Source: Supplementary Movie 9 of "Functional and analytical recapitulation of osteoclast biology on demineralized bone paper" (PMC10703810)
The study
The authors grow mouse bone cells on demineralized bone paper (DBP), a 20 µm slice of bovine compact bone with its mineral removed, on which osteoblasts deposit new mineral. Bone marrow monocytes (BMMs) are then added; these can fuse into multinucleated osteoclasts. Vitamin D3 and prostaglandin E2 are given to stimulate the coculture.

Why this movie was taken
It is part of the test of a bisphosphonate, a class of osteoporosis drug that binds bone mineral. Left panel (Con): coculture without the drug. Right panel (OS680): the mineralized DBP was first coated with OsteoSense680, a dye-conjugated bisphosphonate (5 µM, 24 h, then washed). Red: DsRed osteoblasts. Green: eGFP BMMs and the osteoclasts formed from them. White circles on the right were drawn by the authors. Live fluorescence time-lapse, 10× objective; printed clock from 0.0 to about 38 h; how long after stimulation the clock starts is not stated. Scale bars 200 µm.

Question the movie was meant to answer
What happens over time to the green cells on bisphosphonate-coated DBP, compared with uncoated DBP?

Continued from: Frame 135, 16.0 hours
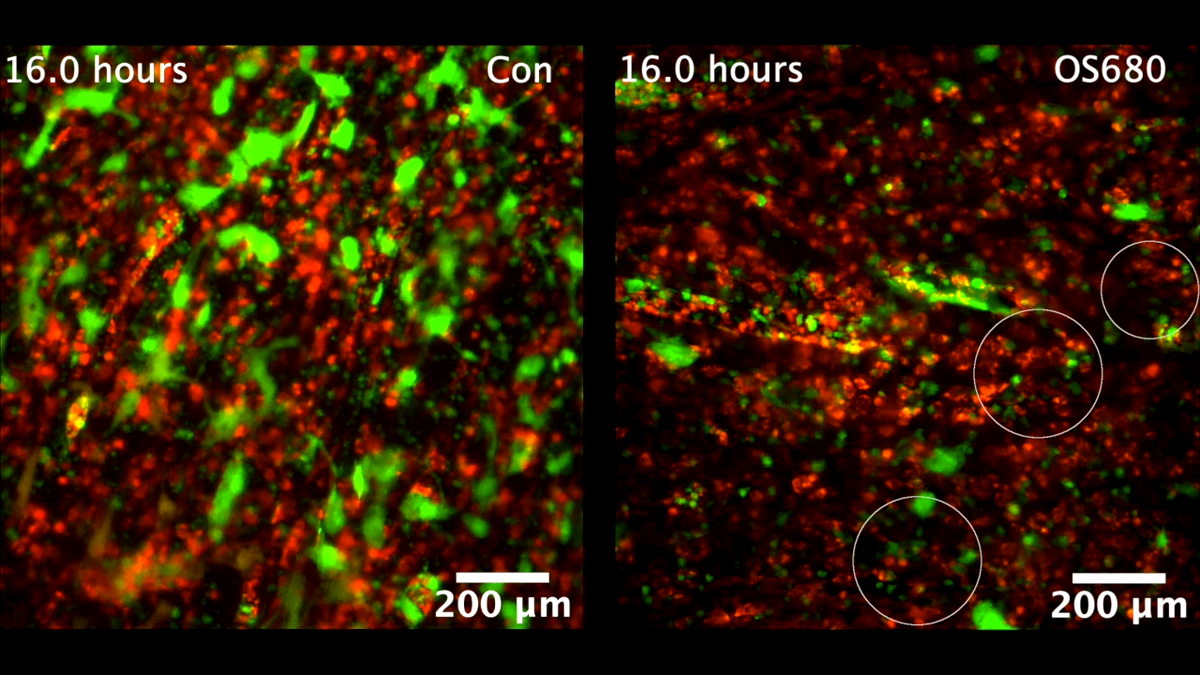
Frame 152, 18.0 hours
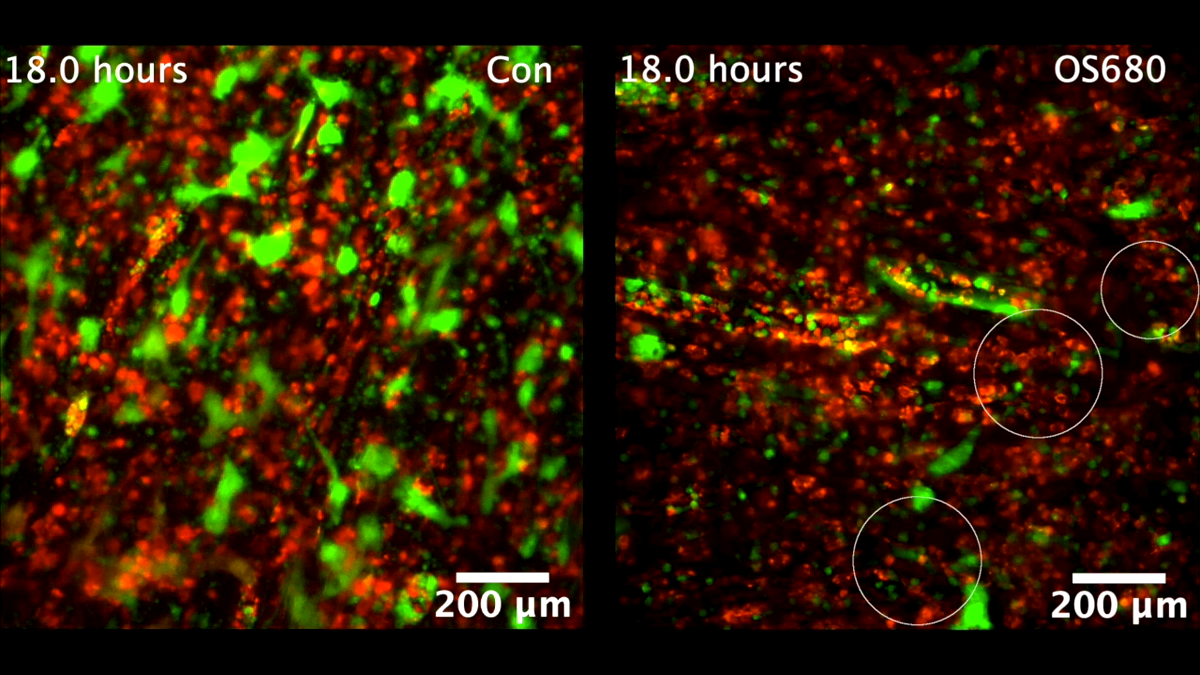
The circled osteoclasts on coated bone do not return, which makes temporary dimming less likely: the middle and right circles still hold only small eGFP cells and specks. Survivors elsewhere keep an active cytoskeleton. The large cell below the lower circle pushes a tapered front up to the circle's edge, so eGFP appearing there is an arrival, not recovery of the lost cell. A second cell above it stretches from a compact body into a slanted taper, while one beneath the canal-like tract rounds up. These cells may have resorbed less and so taken up less drug, or may simply not have reached the toxic stage.

On uncoated bone, osteoclasts keep remaking contacts. The large mass now appears continuous with the compact body beside it, while its link to the slender cell on its other side thins to a strand. Fusion is possible, but an earlier contact here came apart. The crescent pulls in its arm and rounds up, still bright, probably retracting rather than dying.

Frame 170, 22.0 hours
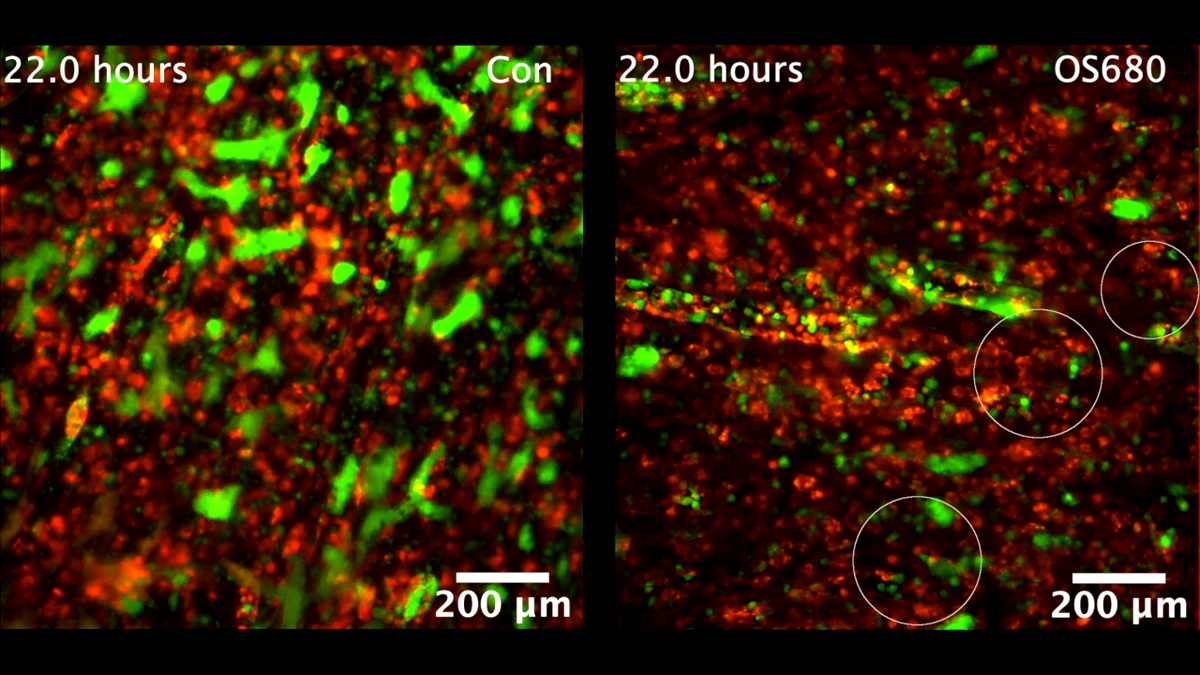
Contacts between osteoclasts on uncoated bone remain reversible. The large mass and the compact body beside it, which looked continuous at 18 hours, are separate by 20 hours, so that join was probably adhesion or overlap rather than lasting fusion. The mass then stretches into a bar that meets the slender cell on its other side, while its former partner bends and shifts its bulk to the opposite end. The rounded former crescent elongates into a bright bar, confirming that its rounding was not death. Such reshaping fits continued actin and adhesion turnover.

On coated bone, no further abrupt loss is clear, and the canal-wall osteoclasts persist: both reporters brighten across this whole panel at 20 hours, and once that is allowed for, eGFP along the wall changes by less than about 10% from 18 to 22 hours. Inside the emptied lower circle, dim eGFP patches join into a thin profile about 140 µm long, less than half as bright as the lost osteoclast. This could be a flattened osteoclast spreading into the vacancy or several small cells in contact; nuclei would be needed to tell. The tapered cell below that circle withdraws almost out of view, so its disappearance cannot be counted as death. Another survivor changes from a slanted taper to an oval, then a flatter, elongated shape, so cytoskeletal failure is still not universal.

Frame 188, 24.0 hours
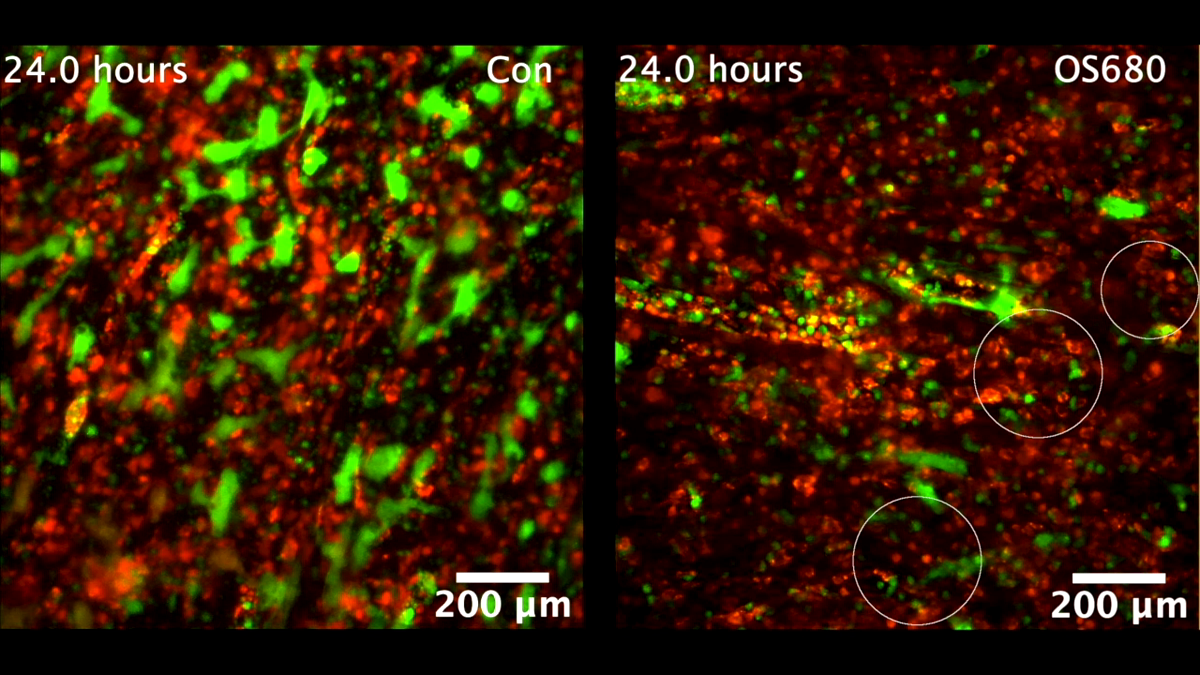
Osteoclasts on uncoated bone are pulling their cytoplasm toward opposing ends, as expected when a large cell has competing protrusive fronts. The large mass bends into two lobes but keeps a thin strand to the slender cell above it; its former partner becomes a dumbbell, and the bright bar that came from the crescent becomes two blocks joined by a narrow bridge. These bridges could precede fission, though they may simply retract. The bright cell farther to the side opens into a branched outline.

On coated bone, eGFP along the canal wall gathers into a bright, star-shaped body at the end nearest the middle circle, while the total along the wall stays the same, so cytoplasm is probably being redistributed rather than lost. The survivor above the lower circle lengthens again, while a smaller eGFP body has apparently moved out of that circle toward it. Two cells at the edges leave or nearly leave view, so they cannot be counted as deaths. No large cell reoccupies the middle or right circle. In the lower circle, the dim eGFP profile draws out to about 130 µm and crosses the circle's margin, as a thinly spread migrating cell would, although a row of small cells could look the same.

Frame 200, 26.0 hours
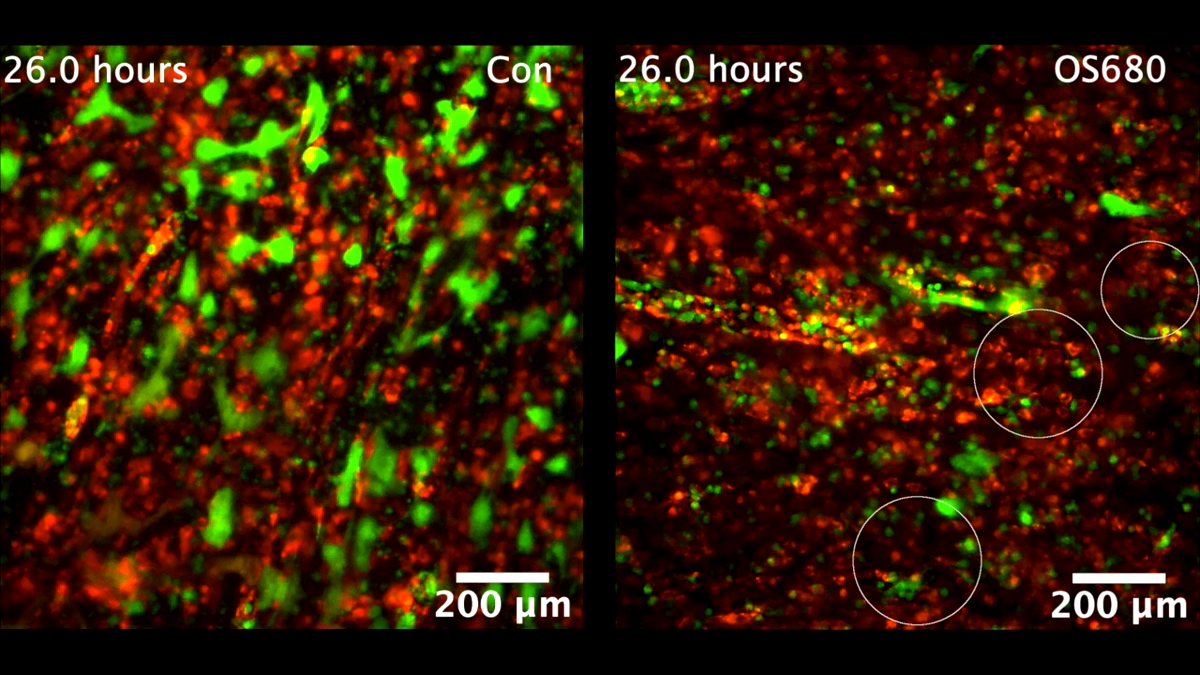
Osteoclasts on uncoated bone are probably settling the competition between their protrusive fronts in different ways. The large mass straightens its two lobes into one body more than 200 µm long, reaching toward the slender cell, so its bend did not lead to fission. The two blocks that came from the bright bar become rounder, yet their narrow bridge lasts; stalled fission or two ends that can still recombine would both look like this. Its dumbbell neighbour's right end dims and softens, perhaps by flattening or leaving focus, and the link to its other end is now faint.

On coated bone, the canal-wall cell gives up its star shape: the bright end becomes diffuse while eGFP strengthens along the wall, which fits redistribution better than rupture. The survivor above the lower circle apparently shortens into a dimmer oval, displaced about 100 µm, and the smaller body returns to the circle's edge. The dim profile in the lower circle also gives way to a ragged patch about 75 µm long, some 130 µm from its former position; the cell may have crawled there, or the patch may be a cluster of small cells already nearby. These survivors remain motile; no clear new death occurs, and DsRed osteoblasts persist.

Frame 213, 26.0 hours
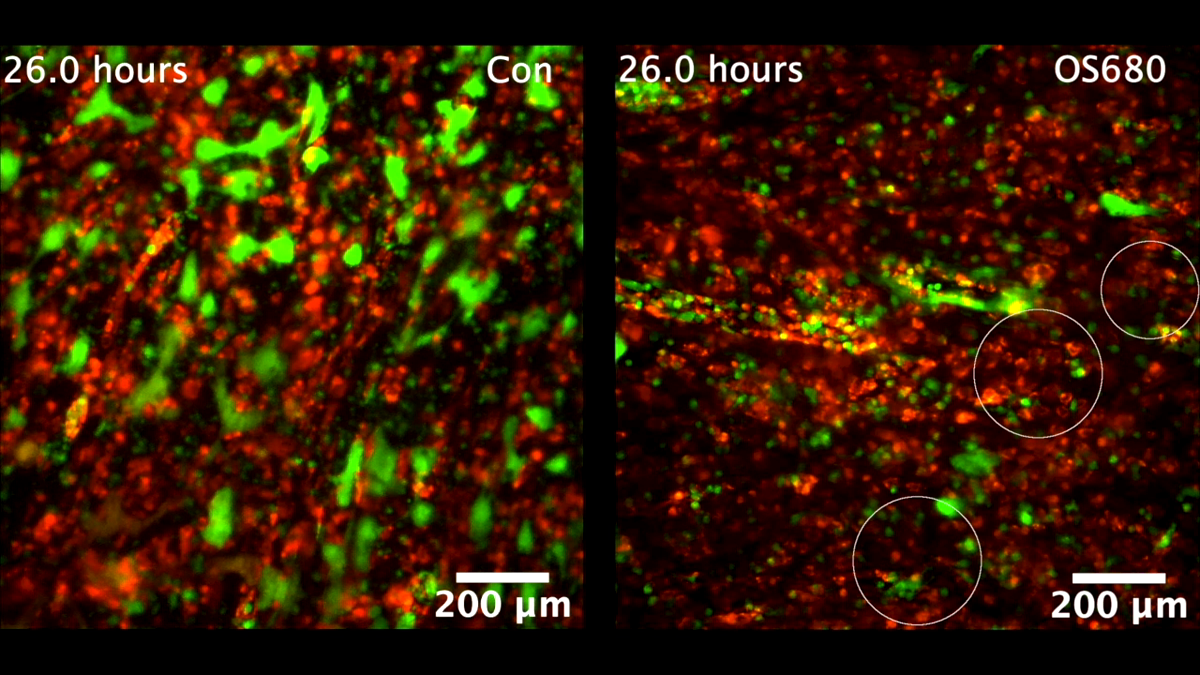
No biological time passes here: the clock stays at 26.0 hours and every osteoclast, monocyte and osteoblast keeps its outline, so this is one time point held on screen. The narrow bridge between the two rounded blocks on uncoated bone has not proved stable, and nothing new is learned about drug toxicity.

The held view does show that some large cells on uncoated bone carry both markers. Several broad, dim eGFP cells, one V-shaped and one with two lobes, lie among sharp DsRed osteoblasts, and a still fainter branched body has weak signal from both reporters. These are probably osteoclasts spread thin or lying at another depth, with osteoblast light overlapping theirs. A sharply bounded oval about 100 µm long holds mottled eGFP and DsRed; it could be a matrix pocket packed with both cell types or an osteoclast that has engulfed osteoblast material, which this view cannot separate.

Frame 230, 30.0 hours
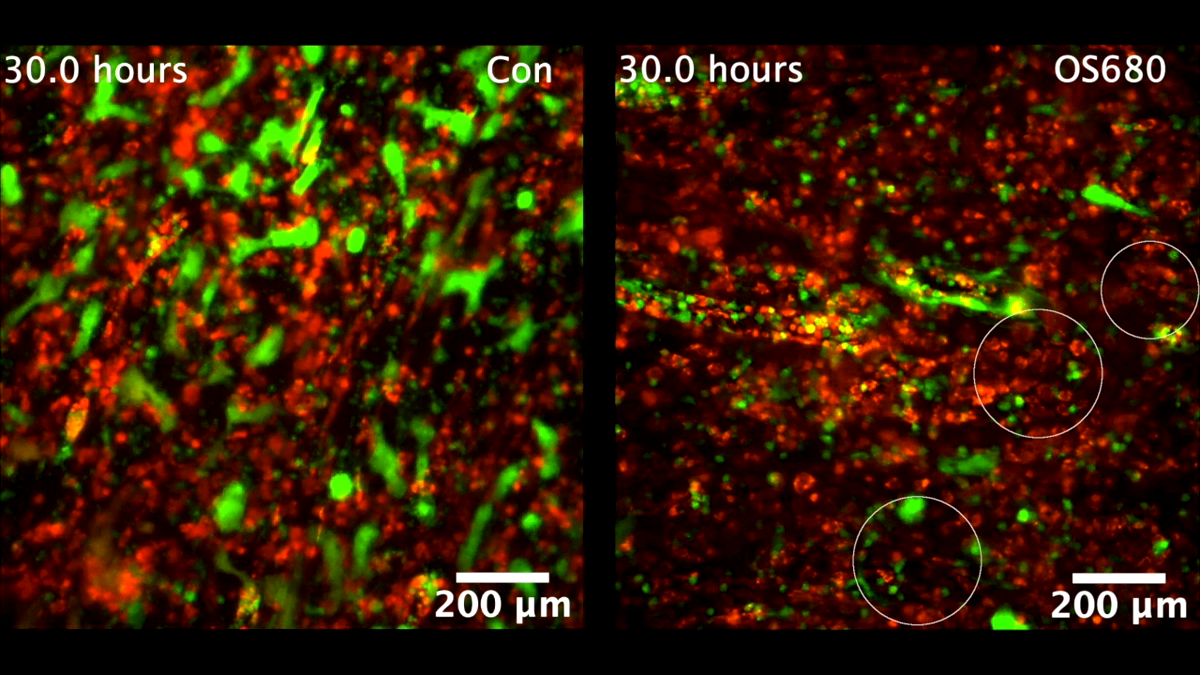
Osteoclasts on uncoated bone resolve their narrow bridges in opposite ways, which fits reversible competition between protrusive fronts. The two blocks merge into one continuous bar by 28 hours, so they were probably ends of one cell rather than a completed fission; by 30 hours most cytoplasm lies at one end. The large mass instead separates by 28 hours into a small body and a larger lobed one, with only a faint strand between them. My earlier view that its bend did not lead to fission was premature, although a very thin connection could remain. A branched neighbour contracts, then extends arms again.

On coated bone, survivors still remodel: one near the right circle sharpens into a taper, and the cell above the lower circle thins, then becomes compact. The smaller body rounds up just inside that circle but stays bright. The ragged eGFP patch in the same circle is still about 90 µm long at 28 hours but only small cells and thin fragments remain by 30, so no large cell has settled there; dispersal of a small-cell cluster, thinning, or death of one dim cell would all fit. A bright cell appears at the lower edge, perhaps the one that left view earlier. No abrupt loss of a bright cell occurs.

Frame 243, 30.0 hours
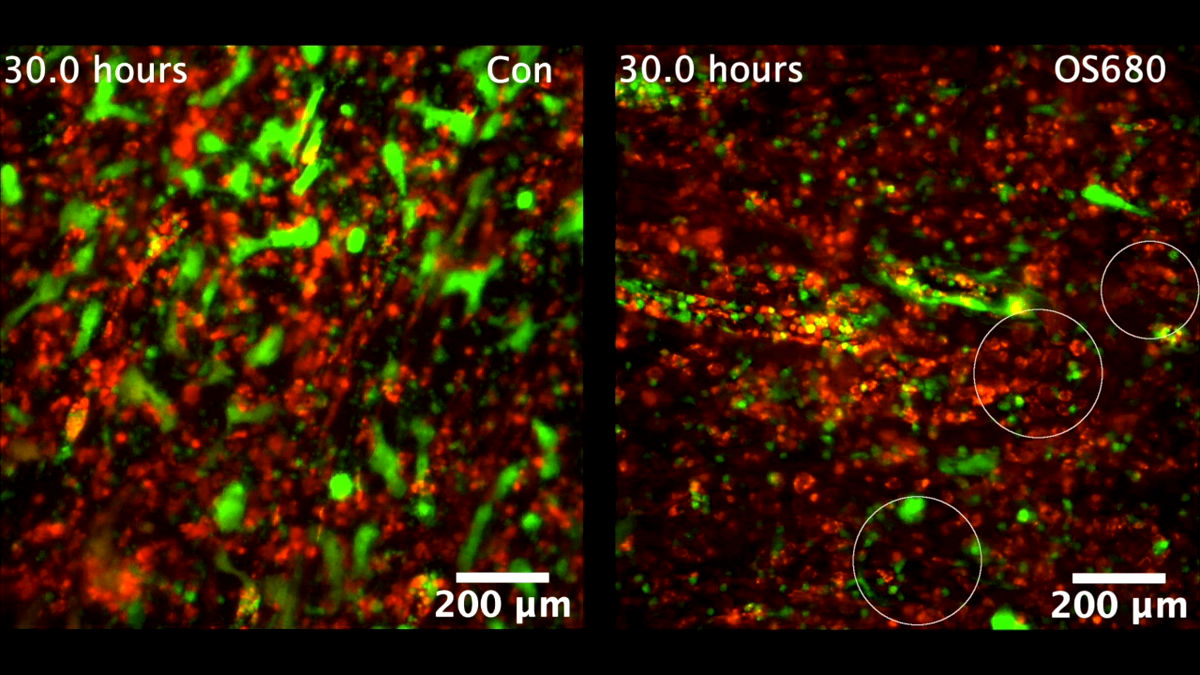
No biological time passes here: the clock stays at 30.0 hours and every osteoclast, monocyte and osteoblast keeps its outline, so this is one time point held on screen. Neither the merged bar on uncoated bone nor the rounded survivor inside the lower circle on coated bone has settled, and nothing new is learned about drug toxicity.

The held view does refine the canal-wall cell on coated bone. Its eGFP borders both long sides of a narrow spindle packed with small, granular eGFP and DsRed cells, and is brightest at the end nearest the middle circle. One osteoclast may wrap around the cut canal, or several may line opposite walls; nuclei would be needed to tell. If several are present, the changes I attributed to one cell redistributing its cytoplasm could include exchange among neighbours, and the loss of one could be hidden.

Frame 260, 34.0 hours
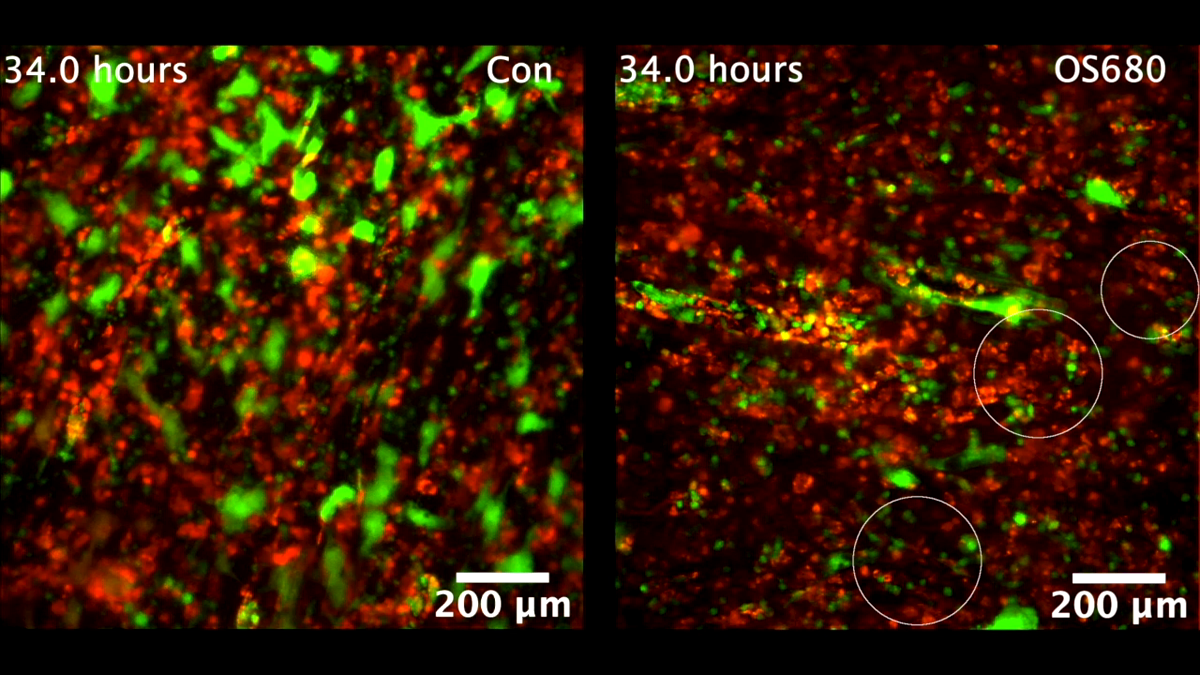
Osteoclasts on coated bone are still crawling and reshaping, so survivors have not uniformly followed the three lost circled cells. The rounded cell inside the lower circle becomes thin and dim at 32 hours; by 34 hours a bright, compact body lies about 60 µm away, just outside it. This is probably the same cell spreading, moving and contracting again, although a two-hour step leaves its identity uncertain. Its neighbour changes from a broad oval to a faint, branched shape, while the taper near the right circle pulls in its tail. eGFP thickens along the lower canal wall, again fitting redistribution or exchange among cells.

On uncoated bone, the bar shortens by 32 hours, then two compact bodies lie near its former end at 34. Fission is possible, so its earlier merger may not have settled the matter; retraction beside another cell would look similar. DsRed overlapping these bodies may be osteoblasts above or below them. The large mass extends new arms, showing continued cytoskeletal turnover.

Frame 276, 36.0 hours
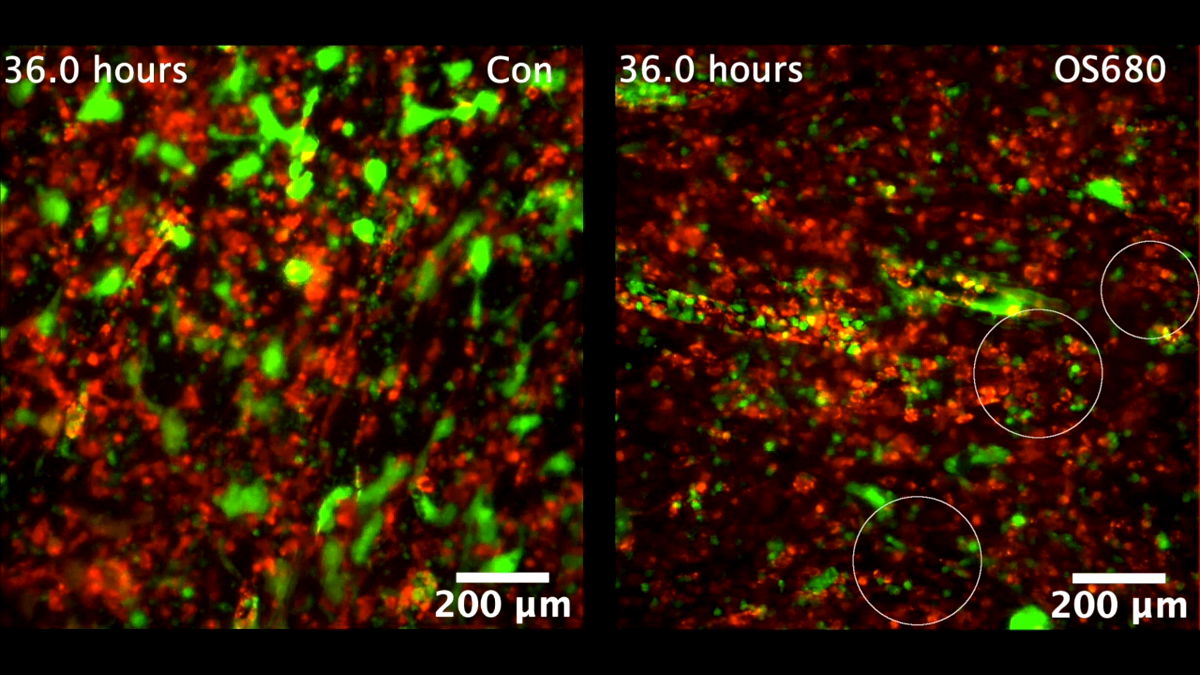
Osteoclasts on uncoated bone keep dividing up and pulling in their cytoplasm, so turnover there is also lively. The large mass becomes slimmer and extends a thin side arm, while a compact oval now lies apart where its lower lobe was; fission or simple parting would both fit. A cell farther to the side thins its tail to a beaded strand, probably as its rear adhesions release. Of the two compact bodies near the former bar, one persists, smaller and rounder, and the other is no longer distinct. It may have rejoined its partner, moved or died, so single disappearances are not unique to coated bone.

On coated bone, the bright body outside the lower circle probably stretches into a dimmer taper at the circle's edge, while its branched neighbour compacts. The canal-wall cell becomes more diffuse. In the other tract, smooth eGFP along the edge gives way to separate small cells, through osteoclast retraction, loss or a focus change. No large cell recolonises the middle or right circle.

